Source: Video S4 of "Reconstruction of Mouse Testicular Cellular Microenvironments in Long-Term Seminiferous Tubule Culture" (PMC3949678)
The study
The authors cut mouse seminiferous tubules into fragments about 1 mm long, plate them without separating or purifying cell types, and ask how the germ cells and somatic cells (such as Sertoli and peritubular myoid cells) behave together over weeks. Cultures are kept at 37°C in DMEM/F12 with 15% inactivated fetal calf serum, with medium changed every two to three days.

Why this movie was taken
It is part of the long-term description of the untreated culture. It is a single panel of transmitted-light (phase-contrast) images with no fluorescent markers, so cell types are not identified by colour. An area of the dish was photographed repeatedly; the printed label gives the culture day, from day 2 to day 56. The exact interval is not stated for this movie (every 1-3 days for the series in general), and framing and lighting may shift between days. No scale bar is given. Strain and age are not stated for this movie; cultures are from adult mice unless otherwise noted.

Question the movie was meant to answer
How does the arrangement of cells in one area of the culture change over weeks, if at all, including in the lower right corner?

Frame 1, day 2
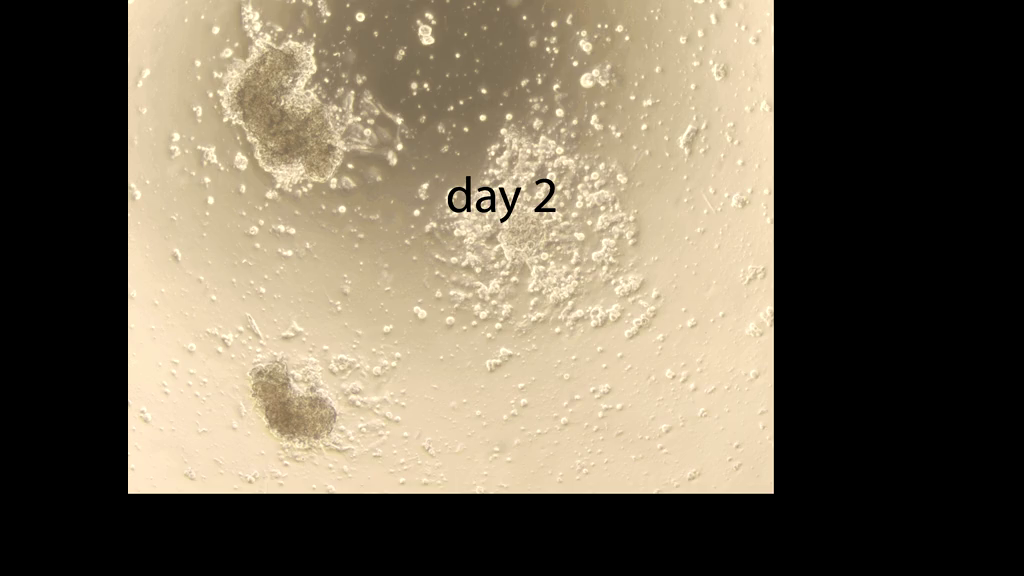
The seminiferous tubule is a tube in which Sertoli cells nurse germ cells from spermatogonia at the base to sperm at the lumen, while contractile peritubular myoid cells and a basement membrane wrap the outside. Cutting it opens both ends, so germ cells can spill out, and the somatic cells lose their enclosed architecture and meet a flat, serum-coated surface. The experiment asks whether this unsorted mixture simply spreads and dies back or organises itself over weeks.

At day 2 the tissue is still mostly fragments and loose cells. Two compact pieces, probably tubule segments, remain too thick to transmit much light, and rounded cells fringe their edges. A few flattened, elongated cells reach out from one side of the larger piece, the clearest outgrowth; myoid or Sertoli cells are likely, but phase contrast cannot tell them apart. To one side of both pieces lies a loose patch of round, refractile cells around a small granular core, perhaps another fragment that has spilled its contents. Round single cells scattered elsewhere are probably shed germ cells, some possibly dying. No continuous somatic layer is evident, and the lower right corner holds only isolated cells and small clumps, so any later structure there must come from migration, proliferation or cells settling.

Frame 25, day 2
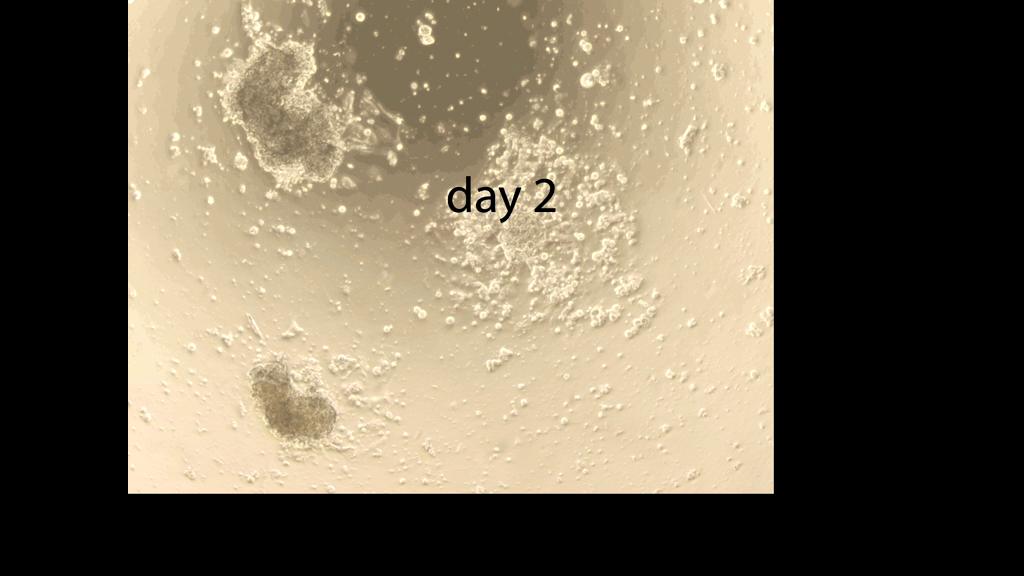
The culture has not moved on: this is still the day 2 photograph held on screen, so no biological time has passed. Every fragment, outgrowing cell and loose round cell keeps its place and shape, so the stillness says nothing about whether the cells are motile, attached or alive.

The baseline stands as described: two compact pieces, one early fan of spreading cells beside the larger piece, a loose patch of round cells to one side of them, and only scattered cells and clumps in the lower right corner. The next dated image will be the first real test of whether the somatic cells spread out from these sources, and whether the unattached round cells persist or are lost, for example with the medium changes.

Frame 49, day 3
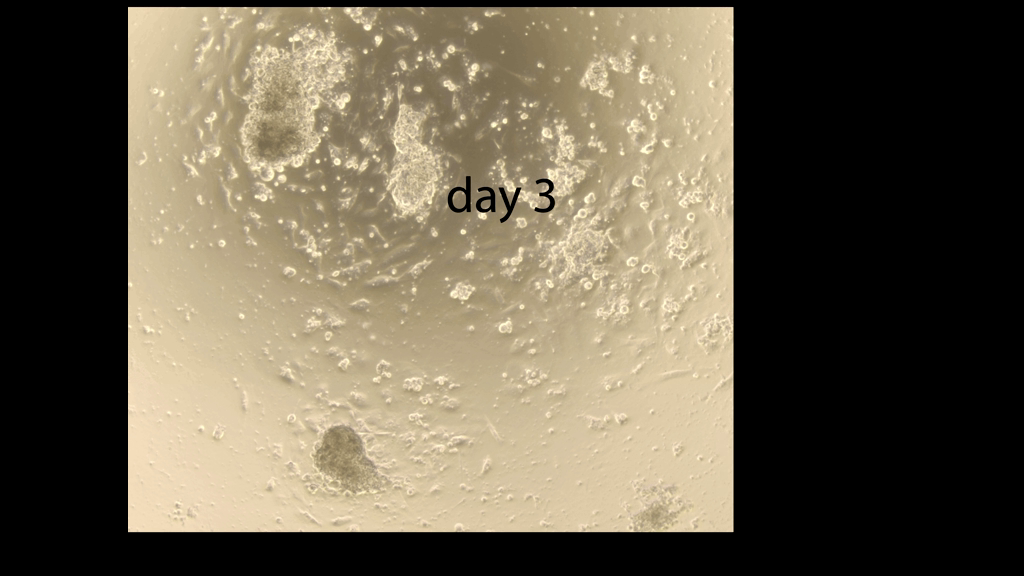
The somatic cells have begun to colonise the dish, and the larger fragment is coming apart. Around it and through the region of the loose patch, flattened, elongated cells now lie on the surface, some aligned in curved tracks, where day 2 showed one small fan. The larger piece is paler over much of its length, with round cells heaped at one end and density kept mainly at the other, as shedding and outgrowth would leave it. One day is short for much proliferation, so attachment and migration from the fragments probably dominate, helped by adhesive serum proteins. Myoid and Sertoli cells remain candidates.

The loose patch of round cells has given way to smaller clumps, many among or on the spread cells. Germ cells are known to attach poorly to bare plastic but to bind Sertoli cells, so selective adhesion is plausible; detachment and washing could also contribute. A compact cluster now sits beside the larger piece, either gathered locally or drifted in, and the smaller piece looks rounder.

The lower right corner now holds a small, dense-cored clump with a loose fringe. The pieces' spacing has changed along with the framing, so it may have settled, moved or simply entered view; local assembly is not shown.

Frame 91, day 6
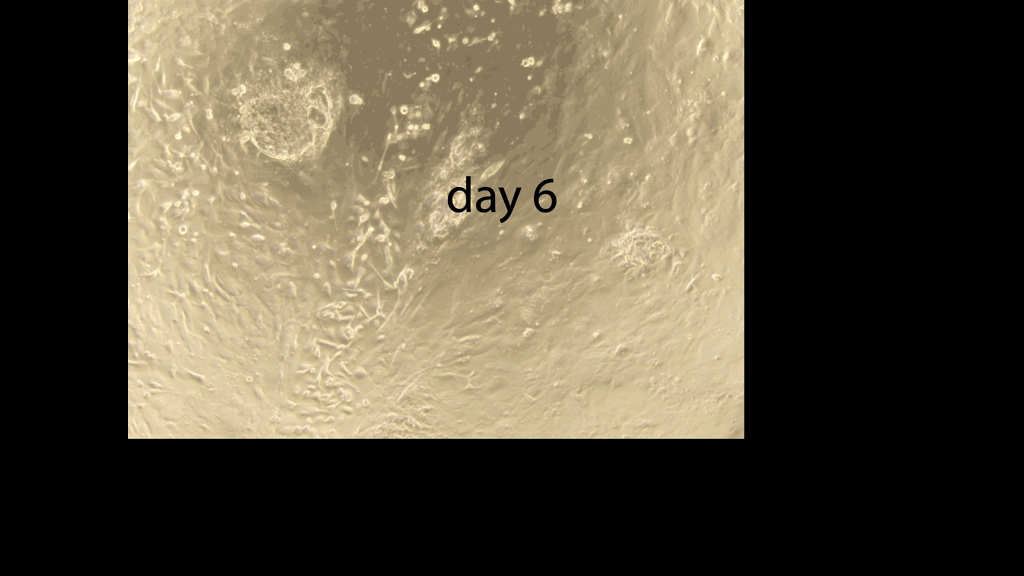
The somatic cells have closed most of the open surface into a near-continuous layer. By day 4 spindle-shaped cells had fanned out between the pieces, and by day 6 flattened cells fill those gaps, often lying in parallel streams as contact-aligned, fibroblast-like cells do. Over three days, proliferation probably adds to migration, though no divisions are resolved.

The larger piece lost its dense core and is now a rounder, more translucent body with a sharp rim and a vesicle-like space on one side. Cell shedding and outgrowth, plus adhesion and contractile tension, could explain this; a true fluid-filled lumen is not shown. The neighbouring cluster has thinned into the layer, while another farther over has stayed compact. Round cells are far sparser, through loss or attachment, and a band of thin, branched, refractile cells lies on or within the layer.

The lower right clump was no longer evident at day 4. The view now stops higher, so neither its site nor the smaller piece's fate can be judged.

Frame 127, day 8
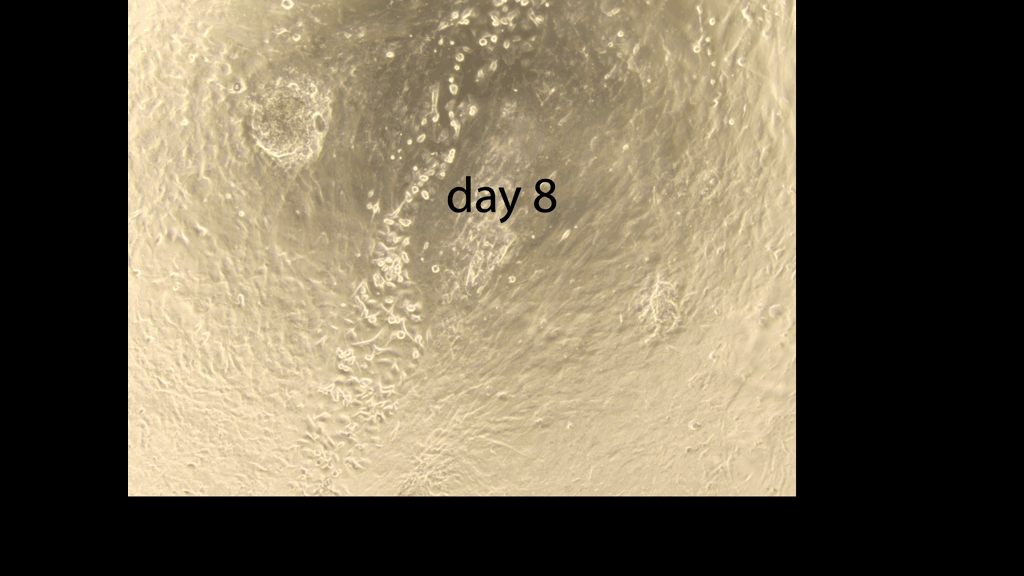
The somatic layer is behaving as a tense but self-repairing sheet. At day 7 a gap had opened beside the rounded body, crossed by isolated, bright-edged cells and bordered by taut strands running to the body. By day 8 flattened cells fill it again. Contractile pull on a local anchor probably tore the sheet, and migration with spreading closed it within about a day; transient rounding after handling or a medium change is an alternative.

The band of refractile cells also rounded up at day 7 and is partly re-flattened now, yet it still runs as a distinct stripe between two aligned fields, so these cells remain less spread than their neighbours. The rounded body persists. The compact cluster farther over has become more stellate, its strands grading into the layer.

An oval, dense-sided aggregate seen below the band at day 7 may be the smaller piece; the day 8 view catches only its likely fringe. The visible lower right is flat sheet, without an aggregate.

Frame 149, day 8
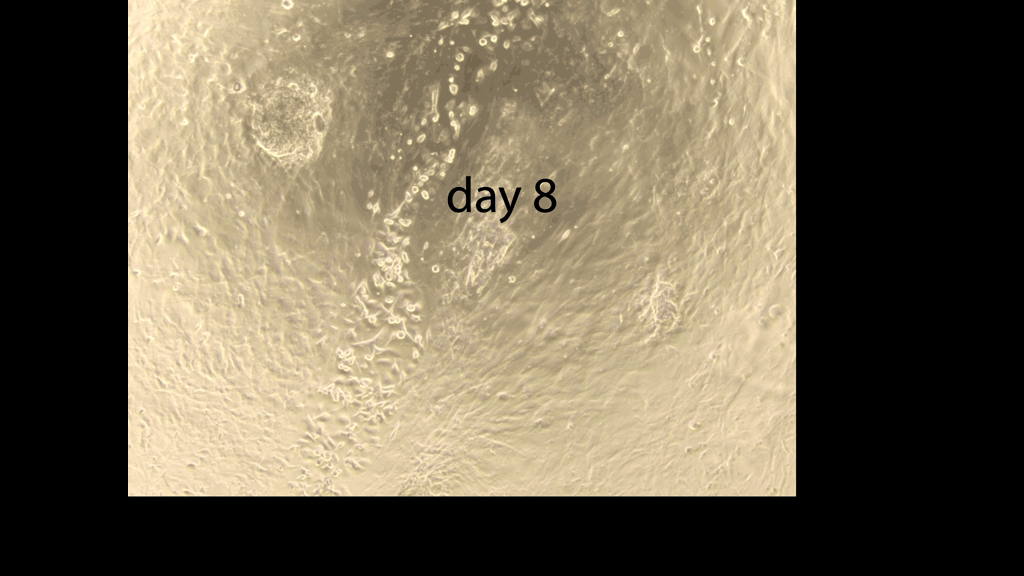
The culture has not advanced: this is the same day 8 photograph held on screen. Every cell in the refractile stripe, the rounded body and the stellate cluster keeps its place and shape, so the stillness of the picture says nothing about motility or contraction in the living sheet.

The state to carry forward is a near-confluent somatic layer with two kinds of inhomogeneity. The stripe is made of cells less spread than their neighbours. The rounded body, the stellate cluster and a rough, granular patch beside the stripe are places where cells or tubule remnants probably lie on or within the sheet rather than flattening fully into it. The visible lower right is still flat layer. Later days will test whether these sites are absorbed or whether the sheet gathers cells around them; this single time point cannot favour either.

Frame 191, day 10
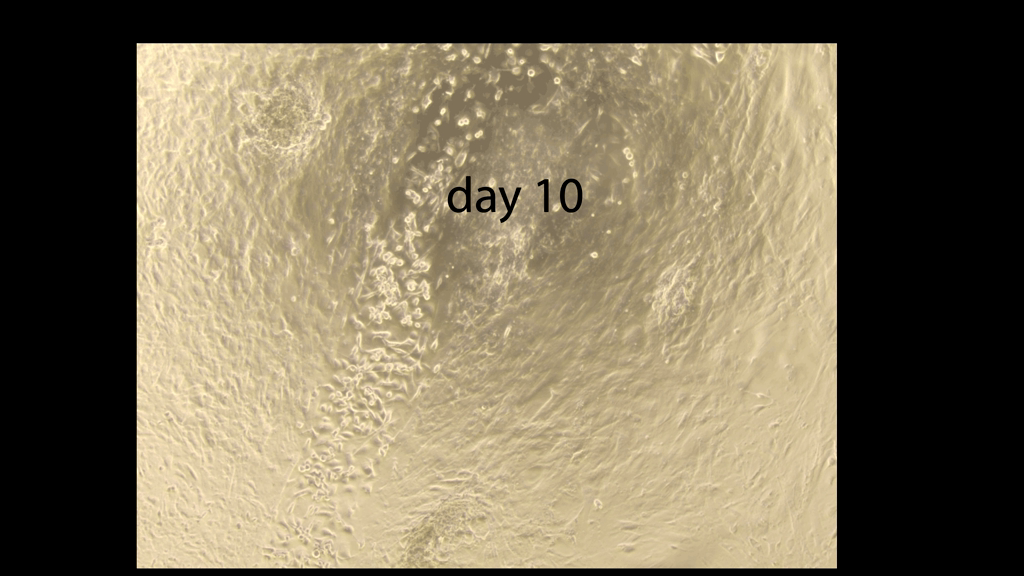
The somatic layer is holding at near-confluence while remodelling around its anchor points. The rounded body has lost its sharp rim by day 10 and grades into neighbouring cells, consistent with outgrowth, flattening or being overgrown. The granular patch beside the stripe narrowed at day 9, then became broader and more diffuse. The stellate cluster instead persists, with elongated cells now aligned along its flanks, as if it is a traction centre; cell recruitment is not shown.

At day 9 a dark, taut edge crossed the sheet below the rounded body, near the border of the view, and by day 10 flat cells occupy that area. A fold or retraction that resolved within a day fits the earlier picture of a tense, self-repairing sheet.

The stripe remains unabsorbed, its cells rounded at one end and branched at the other. The oval aggregate below it also survives, fringed by aligned cells. The lower right corner is still flat, streaming layer without an aggregate.

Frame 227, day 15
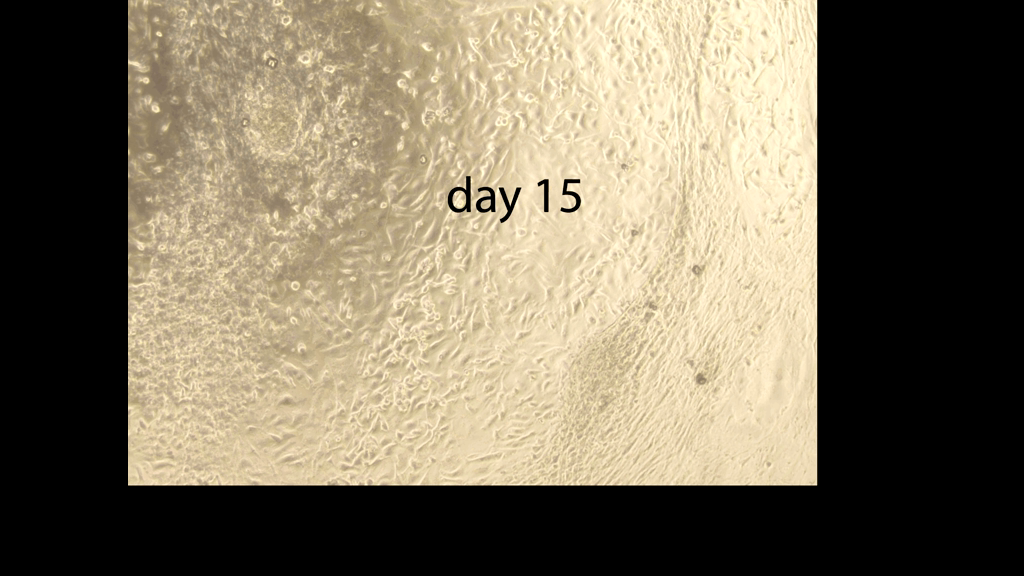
The somatic layer has gone from a mostly flat sheet to one with cells concentrated along lines of tension. At day 11 it drew back along the stripe: both sheet edges became sharp and taut, and the strip of round, refractile cells between them roughly widened by half or more over a smooth, apparently bare floor, with another gap on the far side. The stripe is thus a seam in the sheet. In rat testicular cultures, cell-free zones likewise open at about two weeks as cells move into clusters, and contractions at their edges then reshape those clusters (PMC3610873).

By day 15 the lower right holds a dense, spindle-shaped ridge of small, packed cells that tapers into a cable, with elongated cells aligned along its flank. Contraction, cell recruitment and proliferation could each contribute. The ridge may derive from the stellate cluster, which had lengthened in a similar orientation, or from the dense oval aggregate, probably the smaller tubule piece. Neither lies quite where the ridge appears and four days are unseen, so its origin is open.

A granular round patch probably marks the former rounded body, with dense small cells below it. Loosely spread refractile cells still separate these crowded regions. The few dark round bodies by the ridge could be compact clumps or dying cells.

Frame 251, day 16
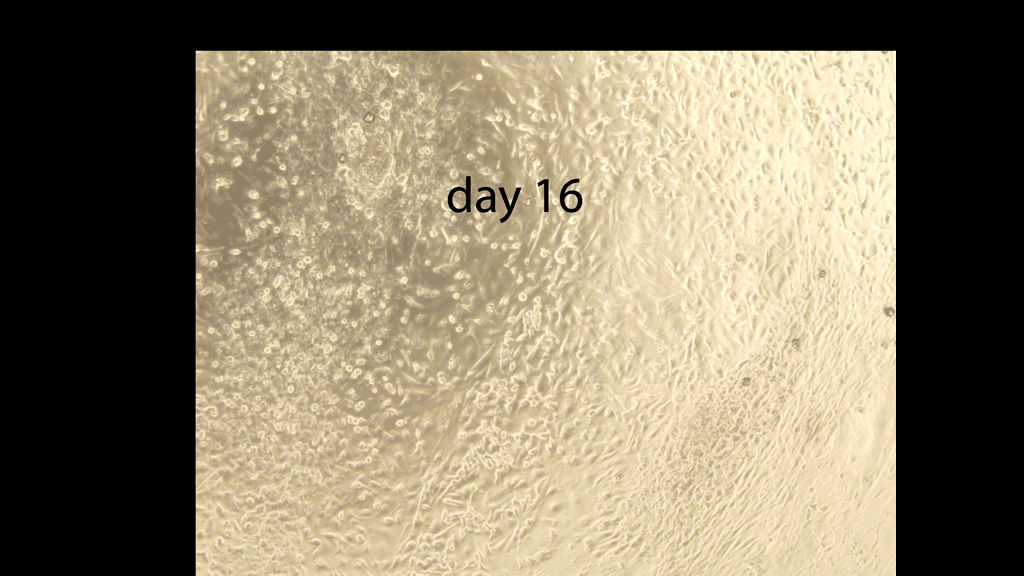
The somatic layer has partly relaxed: the dense ridge in the lower right is now broader and looser, and the cable that ran from its tapered end is no longer distinct, with separate short cells occupying its approximate course. The sheet may have lost contractile tension or an anchor point beyond the view, letting crowded cells spread. Focus could soften the ridge, but would not easily erase the whole cable. The ridge's core is now a mosaic of small polygonal cells flanked by elongated, aligned ones, perhaps an epithelial-like (possibly Sertoli) group bordered by myoid or fibroblast-like cells. So day 15's condensation was at least partly reversible.

Around the granular patch and below it, many more cells are round and refractile, with sparse spaces between them. Loss of adhesion, after tension release or a medium change, is plausible. Germ cells, dividing cells and dying cells also round up, so this does not establish proliferation. The patch itself persists.

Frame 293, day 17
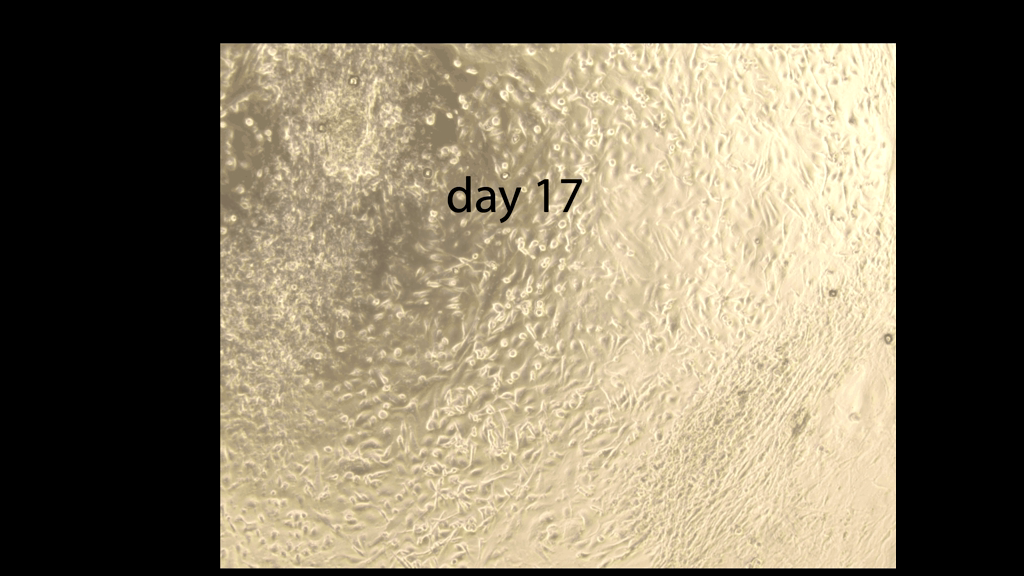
The somatic cells are re-adhering below the granular patch: many of day 16's round, refractile cells there are gone, and sparse, elongated cells now occupy much of that margin. Respreading within a day fits the transient loss of adhesion suggested earlier, although some round cells may have detached or been washed away. Toward the patch, the small cells form a denser, granular field with a clearer border beside a sparsely populated zone. Cell-cell adhesion and contraction probably draw them together, but proliferation could add to this. The patch itself looks more compact and raised, though focus may exaggerate that.

In the lower right, the ridge persists as a broad band, its small-celled core flanked by long, parallel cells that continue beyond it. The day 15 cable has not clearly re-formed, so the band keeps its alignment without recondensing. The two round dark bodies on the core have become irregular dark patches at about the same places, and a clump on the ridge's flank, faint at day 16, is now dark, so cells or debris are probably piling up or being retained there rather than cleared. Just outside the flank, a smooth, cell-poor spot has a sharper border than before, perhaps a small opening under tension.

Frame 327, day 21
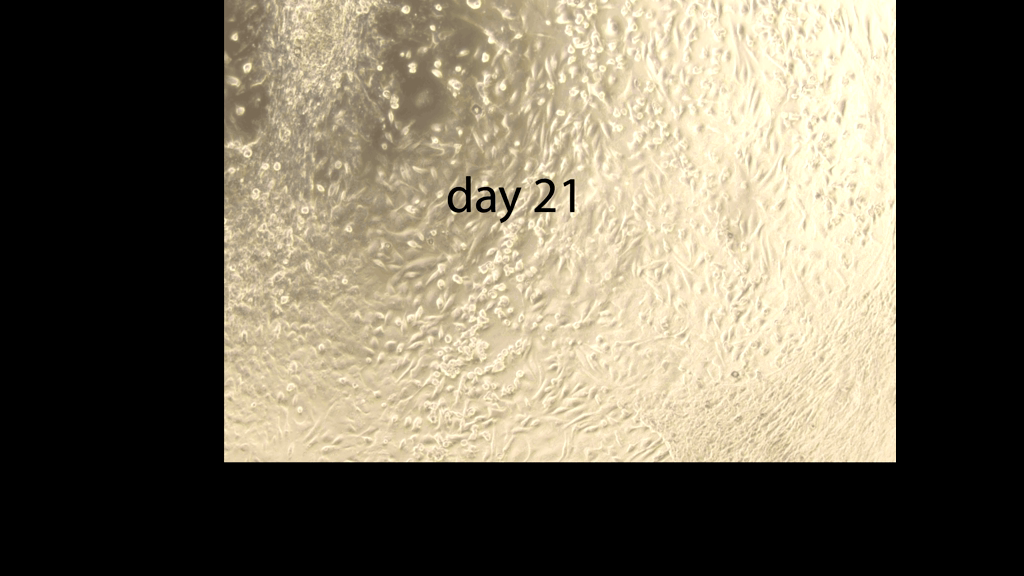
The somatic cells are sorting into sharper territories, with the crowded groups gaining edges while the cells between them stay loosely spread. At day 18 many round, refractile cells reappeared over the granular field below the patch, so day 17's re-adhesion was short-lived. By day 21 that field is sparser and flatter, while the patch grades into a narrow, fibrous column flanked by nearly empty zones holding a few round cells. Contraction pulling neighbours inward would explain both the column and the clearing; cell loss could add to it.

The refractile stripe has gathered into chains of touching cells, suggesting that they adhere to each other more than to their spread neighbours.

In the lower right, the small-celled core persists and now has a smooth, sharp border on one side, as a cohesive, epithelial-like group would form. Aligned cells still flank it. The cropped view hides its far end, so growth or full recondensation cannot be judged, nor can the fate of a small opening seen beside it at day 18.

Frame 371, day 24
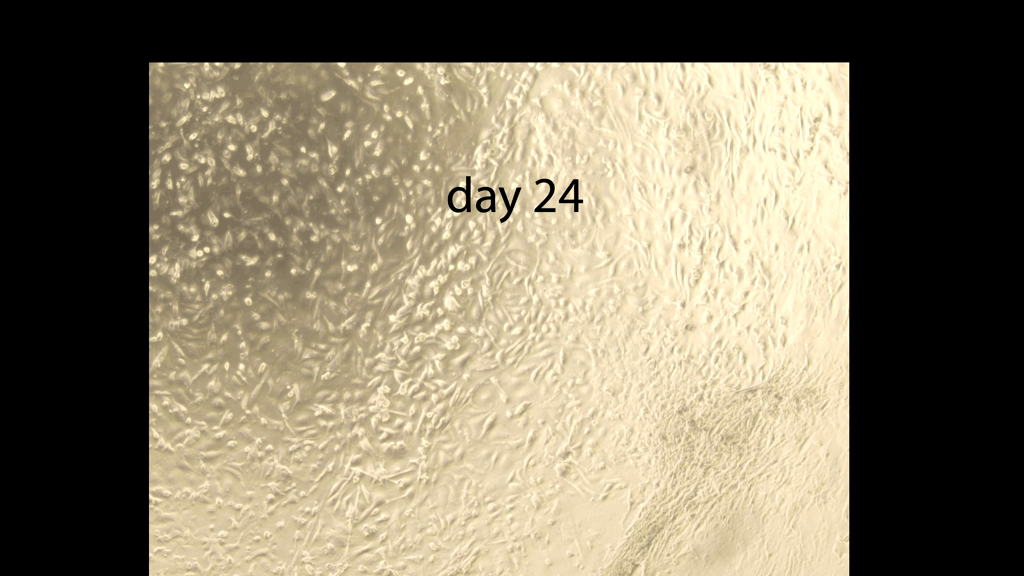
The somatic cells in the lower right are condensing again. The small-celled core, fairly even at day 21, now has darker, crowded patches and a taut, curved strand along its far edge, suggesting overlapping cells under tension. It funnels into a narrow, dense cable bordered by flat, sparsely populated sheet. Contraction of aligned cells, held together by cell-cell adhesion, probably draws the group inward, though proliferation could add cells. Day 16's loosening thus looks like one phase of a reversible cycle. The cable lies largely beyond day 21's view, so when it formed is unknown.

Near the former granular patch, the lower part of the fibrous column is gone, and scattered round and spindle-shaped cells occupy its approximate place. The column may have dispersed, detached or retracted; the patch itself is out of view. The stripe's chains have also loosened, many of their cells now elongated and spread, so the mutual adhesion inferred at day 21 was not lasting.

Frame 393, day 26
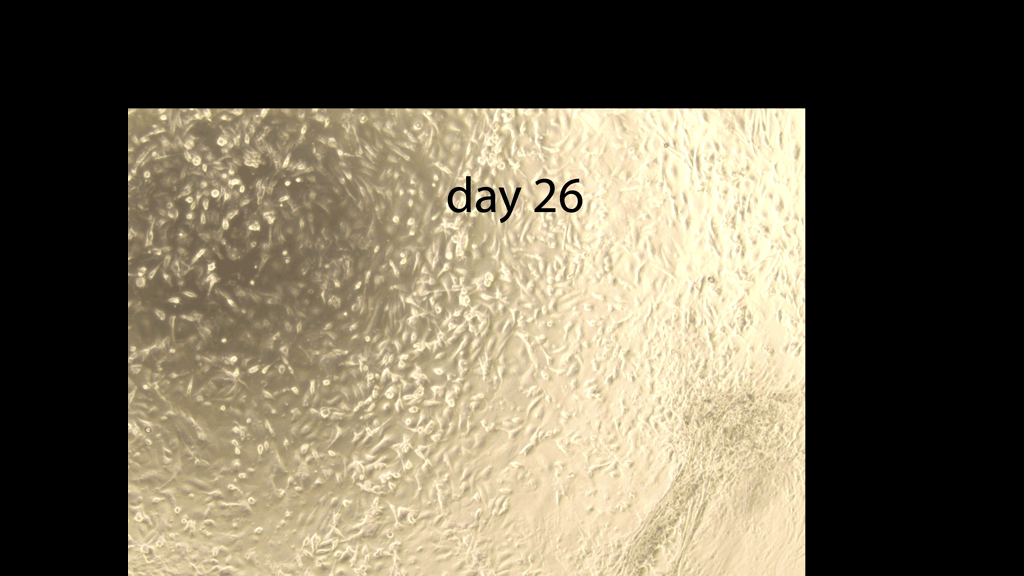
The somatic cells in the lower right are still condensing, and the core is becoming a contractile node. At day 24 the small cells filled a broad band that narrowed gradually. Now a dense, roughly triangular mass has a straight, taut upper edge and a concave flank that sweeps into the cable. Cells held at a few anchor points and pulling on each other would produce this shape. The cable is more sharply set off, with a thinner parallel strand beside it and a smooth, flat sheet between it and the edge of the view. Inward pulling of neighbours probably cleared that area, though the view crops the node's far side, so net growth cannot be judged.

The refractile stripe is merging into its surroundings: its cells are more scattered among similar short, spread ones. Farther off, larger rounded cells and a small granular clump sit among spindle cells, so adhesion there remains incomplete; dividing, dying and germ cells are indistinguishable.

